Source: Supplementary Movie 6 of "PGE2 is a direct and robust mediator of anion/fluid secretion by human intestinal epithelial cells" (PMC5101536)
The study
The authors grow organoids, three-dimensional cultures of purified epithelial cells from human intestinal biopsies, kept in a stem/progenitor-rich state as a model of crypt cells. They add substances that may drive anion and fluid secretion and use the organoid's cross-section area as a readout of fluid moving into its inner space.

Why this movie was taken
It is one of a set testing six endogenous mediators one at a time, each on a jejunal organoid. Here the mediator is histamine (10⁻³ M), which acts through Gq-coupled receptors, 3 days after passage. The donor is not stated for this movie; most organoids in the study came from uninflamed mucosa of Crohn's disease patients. Single panel, transmitted-light phase contrast, no fluorescent marker. Images were taken at 1-min intervals for up to 60 min at 37 °C and 5% CO2; the printed clock runs from 0 hr 00 min to 1 hr 00 min. Scale bar 100 µm. The exact moment of histamine addition relative to the first frame is not stated.

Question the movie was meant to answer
Does the organoid's size or shape change during an hour with histamine, and if so how, how fast and by how much?

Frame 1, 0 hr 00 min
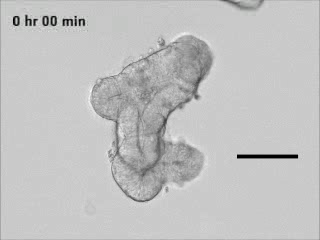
This jejunal organoid is a closed, folded tube of epithelium, probably stem/progenitor-rich, with several blunt crypt-like buds. In such cultures the apical membranes face the enclosed lumen and the basal sides face the surrounding gel. Secreting cells load Cl⁻ basolaterally through NKCC1 and release it apically through channels such as CFTR; Na⁺ and water follow, and the fluid is trapped. Histamine reaching basolateral Gq-coupled receptors (H1 in other intestinal epithelia) should activate phospholipase C and raise Ca²⁺. That opens basolateral K⁺ channels, which strengthen the drive for Cl⁻ exit, and perhaps Ca²⁺-activated apical Cl⁻ channels. The experiment asks whether this moves enough fluid to enlarge the organoid, and whether any response lasts, since Ca²⁺-driven secretion is often brief.

At 0 min the organoid holds little visible fluid. Its lumen is pressed into thin dark lines along the middle limb and within the buds, between walls roughly 30–40 µm thick. In the lowest bud, fine striations converge on a slit, as expected of tall columnar cells around a nearly closed lumen. The outline is smooth and mostly sharp, suggesting an intact epithelium, with only a few rounded cells or fragments outside. Histamine may already be present, so this may not be a true unstimulated baseline.

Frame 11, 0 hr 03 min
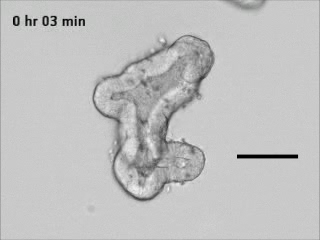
The organoid has not clearly swollen in the first 3 minutes, but its lumen begins to show. Its cross-section area changes by only about 1%; the lowest tip stays within 1 µm, and the left bud lies a few micrometres further in, mostly because the whole scene drifts that way. What emerges is its internal plan: a branching lumen, roughly 30 µm wide in the upper body, runs into the left bud and down the middle limb between continuous epithelial walls. Part of this is a focal shift, because the side bud sharpens while the outside debris changes focus too. My earlier reading of little luminal fluid may therefore have been too low for the upper body, where the first plane perhaps grazed the wall.

Some real opening is likely as well: the middle limb's slit is still narrow at 2 min but clearly wider at 3 min, although the limb's outline toward the side bud stays equally sharp. Early Ca²⁺-driven Cl⁻ and K⁺ loss could move water into the lumen while shrinking the cells, widening the cavity without enlarging the organoid. That mechanism is a guess, as focus was still changing.

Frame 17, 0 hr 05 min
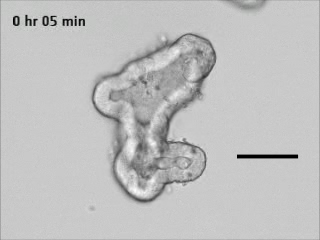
The epithelium now appears to be secreting: the lumen is filling in several places and the organoid's outline has started to grow, by about 3–4% in area over both minutes. The upper chamber widens to roughly 45–50 µm, and its narrow lower end rounds out. The left bud's slit broadens, and the side bud's becomes a beaded cavity. The outer surface moves out only about 2–3 µm at the upper tip, side bud and lowest tip, so space is gained mainly by the upper walls thinning from about 30 to 26 µm. The outside debris is still sharpening, so focus must contribute to how clearly the lumen shows; the outward movement of three separate ends at once is the better evidence that the opening is real.

Ca²⁺-driven Cl⁻ exit with Na⁺ and water following would fit. Wall thinning could reflect cells stretching under luminal pressure, losing KCl and water themselves, or both. Cross-section area would therefore underreport this early filling. The middle limb remains narrow, perhaps resisting expansion. Without an untreated control here, histamine's causal role remains an inference.

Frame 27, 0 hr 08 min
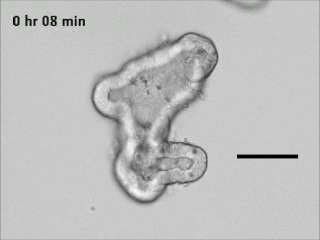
The epithelium keeps moving fluid into its lumen, and the organoid as a whole keeps enlarging, gaining about 4–5% in area in 3 minutes. Growth is gradual and comes from several ends: the upper tip pushes out about 2–4 µm, and the side bud and lowest tip about 2 µm each. The left bud's outer surface barely moves, although its lumen extends slightly toward the tip. The upper chamber widens by about 10 µm, its lower end advances about 4 µm toward the middle limb, and its lower-right wall bows outward. In the side bud, the beaded cavity lengthens and its constriction widens, so fluid is opening the bud from within.

Internal filling still exceeds outward growth, which supports the 5-min reading that walls yield first. Continuing Cl⁻ secretion with Na⁺ and water following is the likely driver, and the lack of any sudden collapse argues that the epithelial seal is holding. The middle limb stays narrow, possibly because its walls are stiffer or more folded. The chamber widens at about 3–4 µm per minute, somewhat less than between 3 and 5 min. That may be the first easing of a Ca²⁺-driven response, although the focus change exaggerated the earlier figure.

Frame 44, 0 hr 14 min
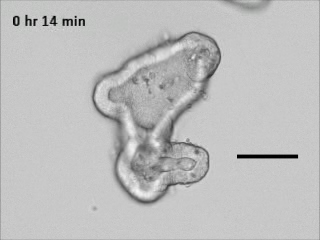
The epithelium is still filling its lumen, but the organoid now enlarges more slowly, by about 0.6% of its area per minute against roughly 1.5% between 5 and 8 min, with no burst, collapse or plateau. The organoid and nearby debris drift about 2–3 µm together, so after allowing for this the upper tip extends only about 2–3 µm, while the side bud, left bud and lowest tip barely grow.

Filling is concentrated in the upper chamber, which widens by about 16–18 µm: its floor rounds out and advances about 3–4 µm toward the middle limb, and its lower-right wall thins and bows outward. Dark flecks over the chamber, possibly shed cells or debris, also spread apart by a few micrometres, as expected if the cavity or its lining is expanding. The middle limb and the side bud's constriction stay narrow.

Continuing net Cl⁻ and fluid secretion against a yielding wall would explain this, with the thinner, wider chamber probably stretching most easily. A Ca²⁺-driven response past its fastest phase fits, but so does slow basal secretion; these frames cannot separate them.

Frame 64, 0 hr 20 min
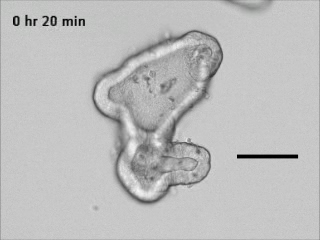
The epithelium is still secreting into its lumen about as fast as in the previous 6 minutes, with the outline again gaining about 0.6% of its area per minute at 20 min. The nearby debris drifts about 2 µm. Allowing for that, the floor of the upper chamber advances about 3 µm toward the middle limb, and its lower-right wall thins and bows outward, so the chamber widens by roughly 10 µm. The upper tip extends only about 1–2 µm, and the left bud and side bud barely grow. In the side bud the constriction widens, turning the beaded cavity into a more even channel.

Steady filling for this long suggests either a sustained component of the Ca²⁺ response or basal Cl⁻ secretion; a single brief Ca²⁺ spike alone explains it less well. The gradual stretch also implies that the tight junctions still retain the fluid.

Inside the chamber, the central dark clump turns and its pieces draw together, so it is probably loose shed material. The flecks away from it keep spreading slightly, as they would if they rest on an expanding lining.

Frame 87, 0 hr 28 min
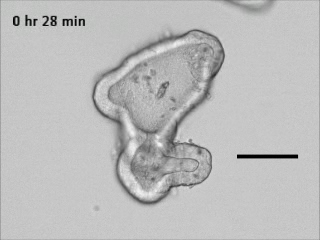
The epithelium is still accumulating fluid, but more slowly than before 20 min. The outline gains about 3% in area over these 8 minutes, roughly 0.4–0.5% of its starting size per minute against about 0.6–0.7% in the previous 6. Debris drifts only about 1 µm. The floor of the upper chamber advances about 3 µm toward the middle limb, having covered a similar distance in the previous 6 minutes, and the chamber widens by about 10 µm. The organoid now gains space mainly by stretching its sides: the lower-right wall keeps bowing outward, and the upper tip extends about 1–2 µm. The left bud, side bud and lowest tip are almost static. The lower cavity opens more evenly into the side bud's channel, though focus may contribute.

Waning Ca²⁺-driven Cl⁻ secretion could explain the slowing. So could steady secretion, because a larger chamber needs more fluid for each micrometre its wall moves, and tension in the epithelium may oppose further stretch. No shrinkage shows, so fluid entry still exceeds any leak or absorption. The central clump keeps turning smoothly to a new orientation, supporting its reading as loose luminal material.

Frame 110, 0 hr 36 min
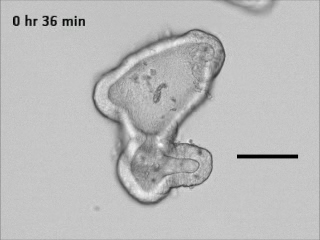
The epithelium is still adding fluid to its lumen at 36 min, slowly and without a pause or reversal. The outline gains about 2.5% in area over these 8 minutes, a little less than in the previous 8. With the outside debris almost stationary, the floor of the upper chamber advances about 3 µm toward the middle limb, as it did before. The chamber widens by about 6–7 µm, less than in the previous 8 minutes, as the lower-right wall bows slightly further outward. The upper tip, side bud and lowest tip each move out only about 1 µm and the left bud stays put. The slowdown I noted at 28 min therefore continues as a gradual decline.

Net Cl⁻ secretion, with Na⁺ and water following, probably still exceeds leak and absorption, and the chamber's thinner walls take up most of the volume. Whether histamine or basal transport sustains it remains unresolved.

The central clump lengthens and bends into a hook, mostly after 34 min, while neighbouring flecks barely move. It is probably a flexible string of shed cells or mucus, and the still flecks may rest on the lining.

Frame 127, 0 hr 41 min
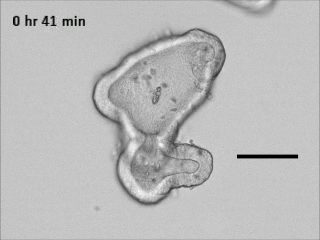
The epithelium is still filling, but more slowly again: over these 5 minutes the outline gains only about 1% in area. With the outside debris steady, the upper tip and side bud each move out about 1 µm or less, near the limit of what can be measured, while the left bud and lowest tip stay put. The floor of the upper chamber hardly advances. The gain is mostly sideways, as the chamber widens by about 2–4 µm between its two long walls.

Net Cl⁻-driven fluid entry therefore probably still exceeds leak and absorption by a small margin, either because Ca²⁺-driven secretion is waning or because the stretched wall increasingly resists. The absence of shrinkage argues that the junctions still retain the fluid already secreted.

In the lumen, the hooked end of the central clump appears to come away as a separate fleck by about 39 min, and the rest resolves into small rounded bodies. That favours a loose chain of shed cells or fragments over the mucus string I also considered, although slight tilting through focus could contribute to the apparent break.

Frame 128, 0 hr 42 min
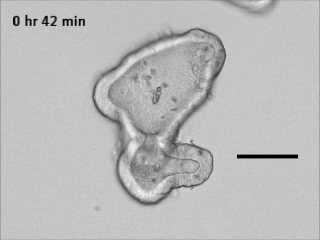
The organoid holds its volume and shape over this minute. The upper tip, left bud, side bud and lowest tip stay in place to within about 1 µm, and the floor of the upper chamber does not advance toward the middle limb. At the fastest filling seen earlier, between 5 and 8 min, that floor would have moved more than 1 µm in one minute, so filling at that rate is excluded. The slow filling I described at 41 min would be too small to see in a single minute, so this interval cannot tell a true plateau from continued slow secretion.

The absence of shrinkage or sudden wall thickening does show that the epithelium is not rapidly losing the fluid it has trapped, so its junctions are probably still tight. The chain of small rounded bodies in the lumen keeps almost the same place and orientation, with only slight changes in its detail, so there is no visible sign of strong fluid movement around it.

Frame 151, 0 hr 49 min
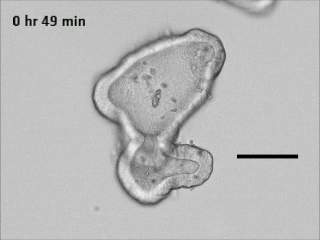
The epithelium keeps filling very slowly over these 7 minutes, with the outline gaining about 1% in area. The upper tip, left bud, side bud and lowest tip hold their positions to within about 1 µm, but the floor of the upper chamber advances about 2 µm toward the middle limb and the chamber's outer width grows by about 1–2 µm, while the outside debris drifts less than 1 µm. Filling is now about a third as fast as it was at 14–20 min, judged by area. Cl⁻-driven fluid entry therefore probably still slightly exceeds leak and absorption; whether Ca²⁺-driven secretion has waned or wall tension opposes it remains open. Walls neither thicken nor retract, so the epithelium still holds its fluid.

Inside the chamber, the chain of rounded bodies slides about 4 µm toward the middle limb while nearby flecks barely move, which fits loose shed material settling or drifting. In the lower cavity, small bright bodies fade gradually and a rounded one becomes clearer, probably through movement or focus.

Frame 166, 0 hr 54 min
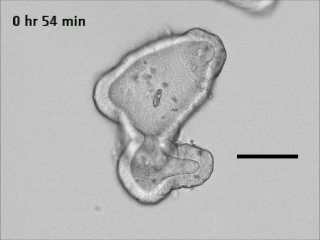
The organoid almost holds its volume for another 5 minutes, so fluid entry now only slightly exceeds loss, if at all. Its left, right and side-bud edges all shift about 1 µm in the same direction as the outside debris, which is drift. The upper tip may extend by 1 µm or less, and the chamber's outer width by about 1–2 µm, giving at most about 1% more area. The floor of the upper chamber stays put, whereas filling at the 14–20 min rate would have moved it about 2–3 µm.

Walls neither thicken nor pull back, so the epithelium shows no net reabsorption or leak that would undo the earlier filling. Probably a low level of Cl⁻ secretion offsets or just exceeds slow loss, or both fluxes are now small; so small a change in volume cannot tell these apart.

The chain of rounded bodies moves little beyond the drift, so its slide toward the middle limb by 49 min has not continued, consistent with loose material that has settled.

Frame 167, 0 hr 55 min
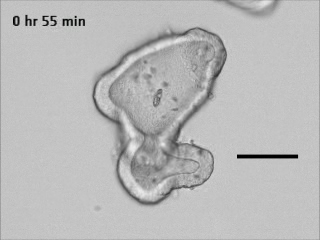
The epithelium holds its trapped fluid for another minute, with no measurable net secretion or loss. The upper tip, left bud, side bud and lowest tip stay within about 1 µm of their previous positions, and the floor of the upper chamber does not advance. The side bud's open channel also keeps its width, and its wall does not thicken, so there is no sign of the lumen emptying. One minute is too short to reveal the slow filling seen since 41 min, so this adds little for or against it. It still cannot separate a low, balanced Cl⁻ secretion from little transport in either direction.

In the lower cavity, a small rounded body fades from view, while the chain in the upper chamber stays in place but loses some crispness. A slight focus shift probably explains both, so I would not read the fading as cell lysis or as fluid flow.

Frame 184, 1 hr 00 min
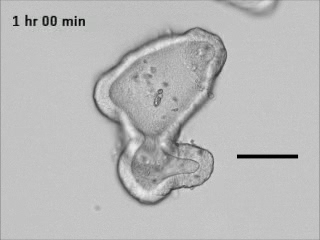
The organoid ends the hour nearly holding its volume, so fluid entry and loss look close to balance across the epithelium. Over these 5 minutes the upper tip, left bud, side bud and lowest tip stay within about 1 µm, the floor of the upper chamber moves by no more than about 1 µm, and the walls neither thicken nor pull back. Since 41 min the outline has gained only about 2% in area, with no sign of lost fluid. In the lower cavity the small rounded body that had faded is visible again, and the luminal chain sharpens, supporting a focus shift rather than lysis.

Over the hour, then, this organoid's cross-section grew by roughly a quarter, fastest in the first 8 minutes or so and ever more slowly after that. Half the gain was made by about 15 min and most of it by 36 min, and the organoid kept its budded shape. Its lumen gained more than its outline, as the walls thinned. Early Ca²⁺-driven Cl⁻ secretion that wanes, or meets rising wall tension, would fit. Without a known addition time or an untreated control here, basal secretion remains possible.

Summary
The organoid is a sealed epithelium whose cells, in known crypt physiology, take up Cl⁻ basolaterally through NKCC1 and release it into the lumen; Na⁺ and water follow and are trapped. Histamine, through Gq and Ca²⁺, should open basolateral K⁺ channels and so strengthen Cl⁻ exit. Transport itself is not visible here, only volume and shape.

The outline hardly changes for 3 min, then grows fastest between 3 and 8 min as the lumen opens into a connected cavity. Focus is still settling until about 8 min, so some of this early opening is apparent only. From 8 to 36 min the middle of the upper chamber widened from about 65 to 105 µm, its floor advanced about 12 µm into the middle limb, its walls thinned, and the side bud's beaded cavity became an even channel. Growth slowed throughout, from about 1.5–2% of the starting area per minute at 3–8 min to about 0.6% at 8–20 min, 0.4% at 20–36 min and 0.2% or less after 41 min. From 36 to 60 min the outline still gained about 3%. The organoid never shrank or ruptured.

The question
The organoid swells gradually and keeps what it gains. Its cross-section area rises about 27% from 0 to 60 min, of which about 14–17% of the 8-min area is added after focus has settled. Its length rises about 6%; most growth is sideways, in the upper chamber. Half the gain is made by about 15 min and about 85% by 36 min. The budded shape persists, but the upper part becomes rounder as its lower-right wall bows outward, and the middle limb shortens into a neck.

The movie answers the size and shape question clearly in direction and timing, less precisely in amount because of the early focus shift. It answers histamine's role only partly: the addition time is unknown and no untreated organoid is shown. In the study's companion movies, the PGE2 organoid more than doubled in area and the ACh organoid grew by about half and levelled off by about 36 min. The bradykinin organoid gained about 12% within 5 min and then stayed flat. So an hour in these conditions does not always bring continued swelling, but these are single, different organoids.

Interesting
The response decelerates but lasts. In human colonoid monolayers the carbachol (Ca²⁺) current is strong but transient, the forskolin (cAMP) current is stable, and the Ca²⁺-activated channel TMEM16a does not act as an apical anion channel (PMC10531629). Enterocytes can also carry cAMP-linked H2 receptors (PMC9610630), so a small cAMP component, basal secretion or rising wall tension could each shape the long tail; this is a guess. H1 and H2 blockers with an untreated control would test it.

The lumen gains more than the outline. The upper wall thins from about 24–27 to 15–16 µm between 8 and 60 min, so outer area probably underreports secretion. Cells may be stretched, or may lose KCl and water. I am fairly confident of the thinning, not its cause. Membrane-labelled 3D imaging of cell and lumen volumes, with and without bumetanide, would test this.

Regions yield unequally. The upper chamber balloons while the left bud keeps a wall about 25 µm thick and the neck stays narrow. Crypt-like buds may be stiffer, through taller cells or actomyosin, or may secrete less. The pattern is clear; the reason is a guess. Myosin inhibition, laser cutting and local ion-flux imaging could separate these.

The lumen holds loose bodies: a hooked rod at 36 min resolves into a chain of rounded bodies by about 41 min. These are probably shed cells, though mucus remains possible. Nuclear, caspase-3 and MUC2 labelling, with matched untreated controls, would identify them and show whether histamine promotes shedding.

